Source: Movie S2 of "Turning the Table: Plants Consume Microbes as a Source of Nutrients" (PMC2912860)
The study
The authors add non-pathogenic, non-symbiotic microbes (the bacterium E. coli or the yeast Saccharomyces cerevisiae) carrying green fluorescent protein to the roots of intact Arabidopsis and tomato plants, and examine how roots and microbes interact.

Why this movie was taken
It is part of the basic description of roots given yeast. It shows Arabidopsis (Col-0) root hairs after incubation with yeast that constitutively express the enzyme TDH3 fused to GFP (green; the authors use the fluorescence as a sign of yeast cell activity). Yeast cells are 3–5 µm across. In the standard assay, roots of plants grown axenically on plates were incubated with yeast for 4 h at room temperature, then washed and viewed by confocal microscopy; the caption does not say whether this plant came from that assay. There is one panel, which appears to be green fluorescence over a transmitted-light view. It has 10 frames; the frame interval and scale are not given, and there is no printed clock or scale bar.

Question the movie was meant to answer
Where are the yeast cells relative to the root hairs, and does anything in the hairs move or change during the recording?

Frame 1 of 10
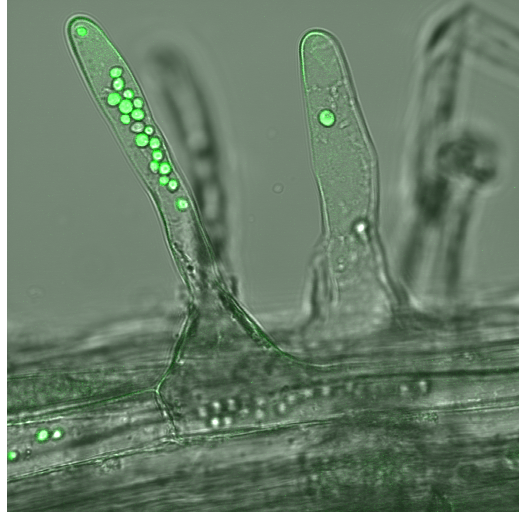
Each root hair is a tubular outgrowth of a single epidermal cell, with a wall enclosing a thin layer of cytoplasm around a large vacuole. In living hairs generally, actin and myosin keep this cytoplasm streaming, and the wall normally excludes particles as large as yeast. The yeast carry GFP on TDH3, a glycolytic enzyme (glyceraldehyde-3-phosphate dehydrogenase) found mainly in the cytosol, so a bright yeast still holds the tagged protein, though brightness alone does not prove it is alive.

Here nineteen round, yeast-like bodies lie within the outline of one hair, eighteen along the shaft and one near the tip. Nearly all are sharp in the same plane as the hair's side walls, and no yeast are seen in the surrounding medium, which favours yeast inside the hair; a single plane cannot settle whether they are in cytoplasm, in vacuole or between membrane and wall. One body in the cluster has far less GFP than the rest, so that yeast has probably lost or degraded the protein. The neighbouring hair holds one fluorescent body about as large as the biggest yeast here, below a row of granules that crosses the hair, and a few more lie in or over an adjacent epidermal cell. Unlabelled round bodies in the first hair's base could be GFP-negative yeast or plant organelles. Both hair walls look continuous, with no visible breach. Faint signal along the walls and through the hair interiors may be plant autofluorescence.

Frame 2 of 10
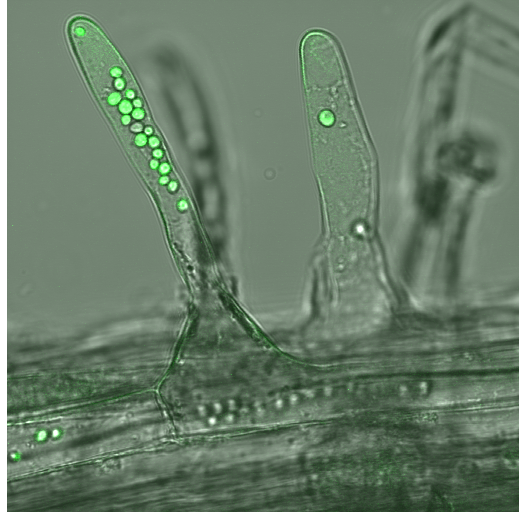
The yeast in the first hair are loosely held rather than fixed in place: over this interval several shift by a fraction of their own diameter, in differing directions, while the hair walls stay still. The tip yeast moves slightly toward one wall and parts of the chain lower in the shaft close up or separate, but the order is kept. In the medium between the hairs, two faint particles drift together, outward from the root and toward this hair, by one and a half to two yeast diameters, probably on a slow current, yet no yeast goes with them. Independent movement within a still outline, unaffected by that drift, argues against cells stuck to the outer wall and fits yeast suspended in fluid inside the hair.

The unlabelled bodies in the hair's base also rearrange, as do the yeast-like bodies in the adjacent epidermal cell. In the neighbouring hair a small particle turns, but the large fluorescent body and the nearby granules do not move, so no streaming shows there. With no shared direction, the yeast movement looks more like Brownian jostling, perhaps in vacuolar sap or the lumen of a dead hair. TDH3-GFP signal falls slightly in most yeast, with no change in their outlines. Two frames at an unknown interval cannot exclude slow cytoplasmic movement, or show that the hair is alive.

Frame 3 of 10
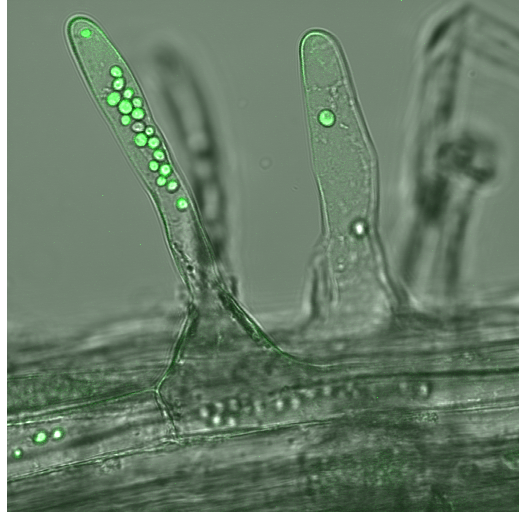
The yeast in the first hair go on jostling without travelling. The tip yeast makes the largest move, about half its diameter, away from the wall it lay beside and toward the middle of the lumen, and it looks stretched, probably because it moved during the scan. Lower in the chain, single yeast shift by a fraction of a diameter while most of the upper cluster holds its positions. The GFP-poor yeast presents a slightly rounder profile, as if it had turned or tilted. Outside, the two faint particles drift on in the same direction as before, again without any yeast following.

In the adjacent epidermal cell, the paired fluorescent bodies separate slightly and the third shifts too. The unlabelled bodies at the end of the first hair's base mostly shift slightly away from the end wall, while those farther along barely do, so a weak local flow is possible there. The neighbouring hair's large fluorescent body again stays put, perhaps tethered or wedged.

Confined thermal motion still fits best; nothing here shows sustained streaming. The walls and yeast number are unchanged, while TDH3-GFP dims a little further.

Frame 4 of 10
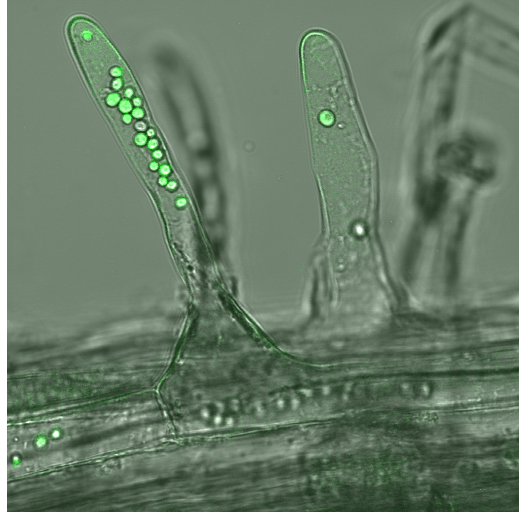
The yeast in the first hair seem shielded from the bathing fluid. The two faint particles in the medium between the hairs again shift together, by about two yeast diameters, as they have done since the start, yet no yeast follows them. The yeast only jostle by a fraction of a diameter: the tip yeast drifts slightly toward the hair base, the lowest yeast in the shaft slightly toward the tip, and the GFP-poor yeast edges toward the near wall. Movement independent of a persistent current is good evidence that the wall encloses them, although yeast stuck to its outside would also resist a current.

In the adjacent epidermal cell, the outermost fluorescent body and one of the pair each move by about half a diameter or more, so they too are loosely held. In this outermost body, and in the tip yeast, GFP sits to one side of the cell's transmitted-light outline, while in the neighbouring hair's fixed body the two coincide. The loose cells probably moved between the recording of the two signals. The unlabelled bodies in the hair's base shift only slightly and in mixed directions, which weakens the local flow suggested earlier. The neighbouring hair's large fluorescent body remains fixed while a small particle beside it moves. Streaming is still not evident.

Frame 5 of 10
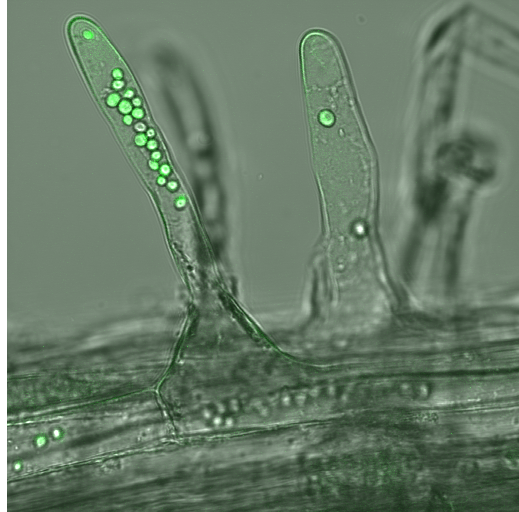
The yeast in the first hair are still jostling in place. The tip yeast shifts only slightly, by about a quarter of its diameter, and its GFP comes back closer to its outline. The two yeast nearest the tip end of the cluster shift slightly toward the hair base, while most of their neighbours hold position. In the lowest yeast, GFP now lies toward the hair tip and reaches past the cell's transmitted-light outline. The same mismatch appeared in other loose bodies in the previous frame, so this cell more likely moved between the recording of the two signals than changed internally.

In the medium, the two faint particles, if they are the same ones, travel about four yeast diameters, the farthest so far, and still no yeast follow. The outermost body in the adjacent epidermal cell again moves farthest among the labelled bodies, toward that cell's inner wall, and its centre brightens, probably from a focus change. Unlabelled bodies in the hair's base rearrange without a common direction. In the neighbouring hair, a small particle moves away from the tip past the fixed fluorescent body.

Loosely suspended bodies in fluid still explain this best; neither sustained streaming nor yeast division is visible.

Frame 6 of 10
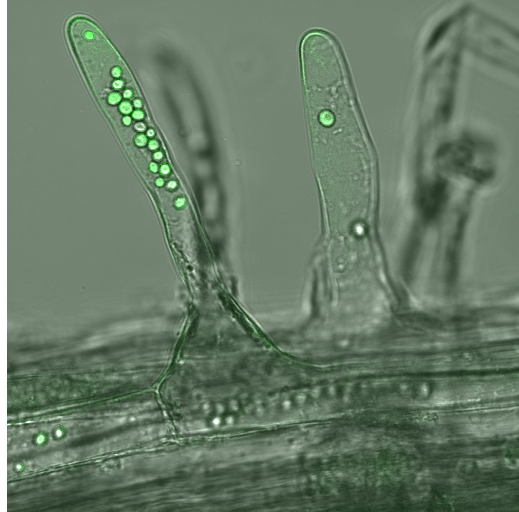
The yeast in the first hair behave as separate, unattached cells rather than a clump or budding chain. Midway along the shaft, two yeast that were almost touching come apart, one edging toward the hair base and the other toward the near wall, while the yeast at the tip end of the cluster moves slightly toward the hair tip. These small, opposed steps do not suggest directed transport. In the lowest yeast, GFP again sits close to the cell outline, as expected if the earlier offset came from a brief movement of the cell; turning or a focus change could look similar.

Outside, a faint particle appears about two yeast diameters nearer the first hair, if it is the same one, and again no yeast follow; this fits enclosure by the wall. The adjacent epidermal cell's three bodies shift slightly, and the neighbouring hair's fluorescent body stays fixed while a small particle beside it moves or turns. Yeast number is unchanged. TDH3-GFP keeps dimming, and even the fixed body in the neighbouring hair, still in focus, has lost about a third of its signal since the start, so the loss does not require movement out of the plane.

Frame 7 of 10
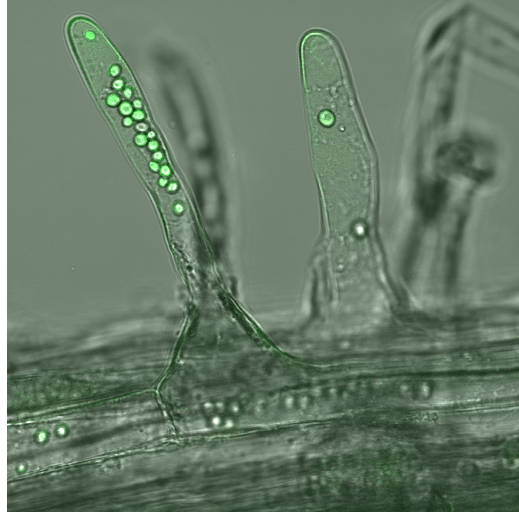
The lowest yeast in the first hair is free to move along the shaft: it shifts about half its own diameter toward the hair base, widening the gap to its neighbours. Its compact bright centre and softer edge suggest that it also changed depth or orientation. Just above it, two yeast draw together, while the yeast at the tip end of the cluster edges toward the hair tip. These opposed steps again look like jostling in fluid, not a stream carrying everything one way.

Two faint particles in the medium, if they are the same ones, drift outward from the root together by about one yeast diameter, while the lowest yeast moves the opposite way. That strengthens the case that the wall shields the yeast from the bathing fluid.

In the adjacent epidermal cell, the paired bodies shift slightly toward the first hair's base. Unlabelled bodies within that base regroup, so they too are mobile. In the neighbouring hair, a small particle becomes sharper beside the still-fixed fluorescent body, probably by moving or turning into focus. The hair walls and yeast number remain unchanged, while TDH3-GFP in the yeast goes on falling.

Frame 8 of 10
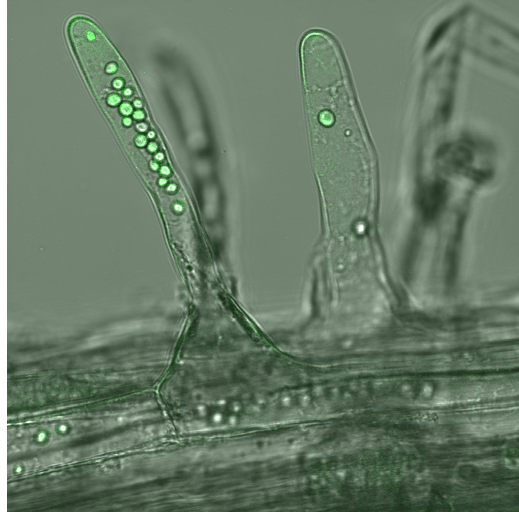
The yeast at the tip end of the first hair's cluster is still free to move: it shifts about a third of its diameter away from its neighbours, toward the far side wall and slightly toward the hair tip. It now looks oval, probably because this naturally ovoid cell turned, or moved during the scan. Most other yeast barely move, as expected of separate bodies jostling in still fluid.

In the neighbouring hair, the small particle moves by a little more than its own diameter, toward the side wall and the hair base, while the fluorescent body stays fixed to within about one per cent of its diameter. Small particles diffuse faster, but the largest yeast in the first hair, about the same size as this body, do move, so size alone does not explain this; tethering or wedging remains likely. The row of granules just above the body is equally still, so body and granules may be held together in cytoplasm that is not streaming.

The adjacent epidermal cell's outermost body moves away from the hair as one of the pair edges toward it. Unlabelled bodies in the hair's base spread in opposite directions, again arguing against streaming. The walls and yeast number show no clear change, while TDH3-GFP dims a little more.

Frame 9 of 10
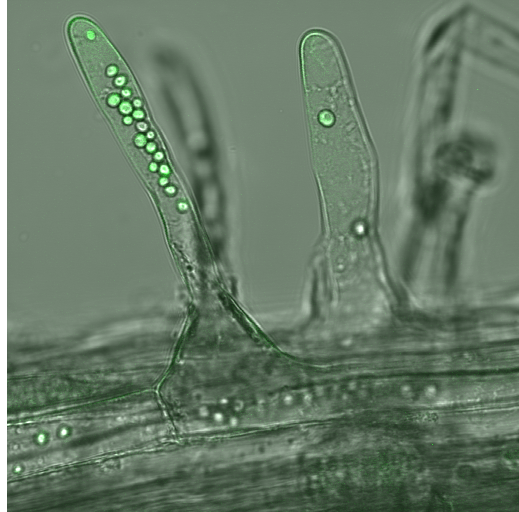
The yeast in the first hair still have room to move within the lumen. The lowest one makes the largest step, almost half its own diameter sideways, ending close beside the wall that faces the neighbouring hair but still within its outline. The two yeast at the tip end of the cluster, which had separated, draw back together by moving in opposite directions. That reversal is expected of jostling in fluid and weakens any idea that the yeast moved off toward the tip under transport.

In the neighbouring hair, the small particle leaves only a blurred trace, probably because it diffused out of focus, while the fluorescent body stays fixed. One unlabelled body in the first hair's base turns from a bright spot into a ring, suggesting movement in depth; others there shift only slightly. The paired bodies in the adjacent epidermal cell also shift slightly.

Streaming, wall breach and yeast division are still not visible. TDH3-GFP is slightly dimmer again.

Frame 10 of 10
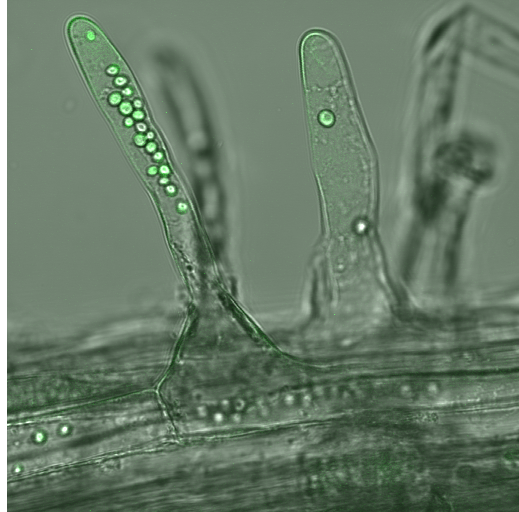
The yeast end the movie as they began it, loosely held inside the first hair and jostling without net transport. The largest step is by the yeast on the inner side of the lower cluster: it shifts about 0.4 of its diameter toward the hair base and now looks oval, while its immediate neighbours barely move. The GFP-poor yeast looks narrower and tilted, so it probably turned. The lowest yeast hardly moves.

In the adjacent epidermal cell, the paired bodies move slightly apart. The neighbouring hair's fluorescent body and granules stay fixed, while an unlabelled body near its base shifts slightly toward the tip.

Across all ten frames, independent yeast movement within unchanged walls, against a steady drift outside, supports an intracellular location. TDH3-GFP fades throughout: the in-focus, fixed body in the neighbouring hair has lost about half its signal. The plant wall's own faint signal fades too while the yeast outlines stay sharp, so bleaching by the laser is more likely than digestion or loss of focus. The movie shows neither entry, streaming nor division, and cannot establish whether the hairs are alive or which compartment holds the yeast.

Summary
Each root hair is an extension of one epidermal cell, and its wall normally excludes particles as large as yeast. From frame 1, nineteen yeast-like bodies already lie within one hair's outline, all but one with strong TDH3-GFP. Through frame 10 they shift and apparently turn independently, mostly by fractions of a diameter, while the hair walls stay still. The tip yeast ends a little under one diameter from its start, having moved mostly by frame 6. The lowest yeast slides half a diameter toward the hair base at frame 7, then crosses sideways toward the wall at frame 9. The cluster keeps its order, as expected of crowded bodies jostling in confined fluid. In the adjacent epidermal cell, the paired bodies nearly double their spacing, and the outermost moves more than its own diameter. The neighbouring hair's fluorescent body stays fixed, as do the granules beside it.

TDH3-GFP dims steadily from frame 1 to frame 10. The fixed body in the neighbouring hair loses about half its signal (at least, since its brightest parts are saturated early on), and the hair wall's own faint signal loses over a third. Outlines stay sharp, so bleaching is the likely cause. The frame interval is unknown, so no speeds can be given.

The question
The movie answers partly. Most yeast appear to lie inside one hair: they share a focal plane with its side walls, remain within its outline and move independently of it (frames 1–10), while particles outside drift steadily outward from the root, by one to four yeast diameters per frame, without carrying them (frames 1–7). Without a depth series or membrane label, I cannot exclude yeast over the hair, or tell cytoplasm from vacuole or the space beneath the wall. The yeast do move, clearest for the tip yeast (frames 1–6) and the lowest yeast (frames 6–9), and small bodies in both hairs also move. The hairs neither grow nor change shape, and I see no entry, division or sustained streaming.

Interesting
1. One yeast has far less GFP than the rest from frame 1, and all dim later. The first could be a dead or partly digested cell. The shared dimming is probably bleaching, because the plant wall fades with the yeast and focus holds. Confidence is high that the signals fall, moderate on bleaching, low on why one yeast began dim. Depth stacks with a viability dye, repeated at lower laser dose and beside free yeast, would test this.

2. Neither the yeast nor the unlabelled bodies in the hair's base show sustained directed motion, and the granules in the neighbouring hair do not move at all. In living Arabidopsis root hairs most organelles circulate along actin (PMC3953408). The yeast may sit in a vacuole, or the hairs may be dead or their streaming arrested. Confidence is high in the observation, low in the reason. Timed imaging with a plant viability dye, plus tonoplast, plasma-membrane and actin markers, would separate these.

3. The neighbouring hair's fluorescent body stays fixed to about one per cent of its diameter per frame, while yeast of the same size in the first hair jostle. It looks like a single large yeast, probably tethered, wedged or set in the same motionless cytoplasm as the granules. Confidence is high that it is immobile, moderate on identity, low on what holds it. Yeast wall staining, membrane markers and optical tweezers could test this.

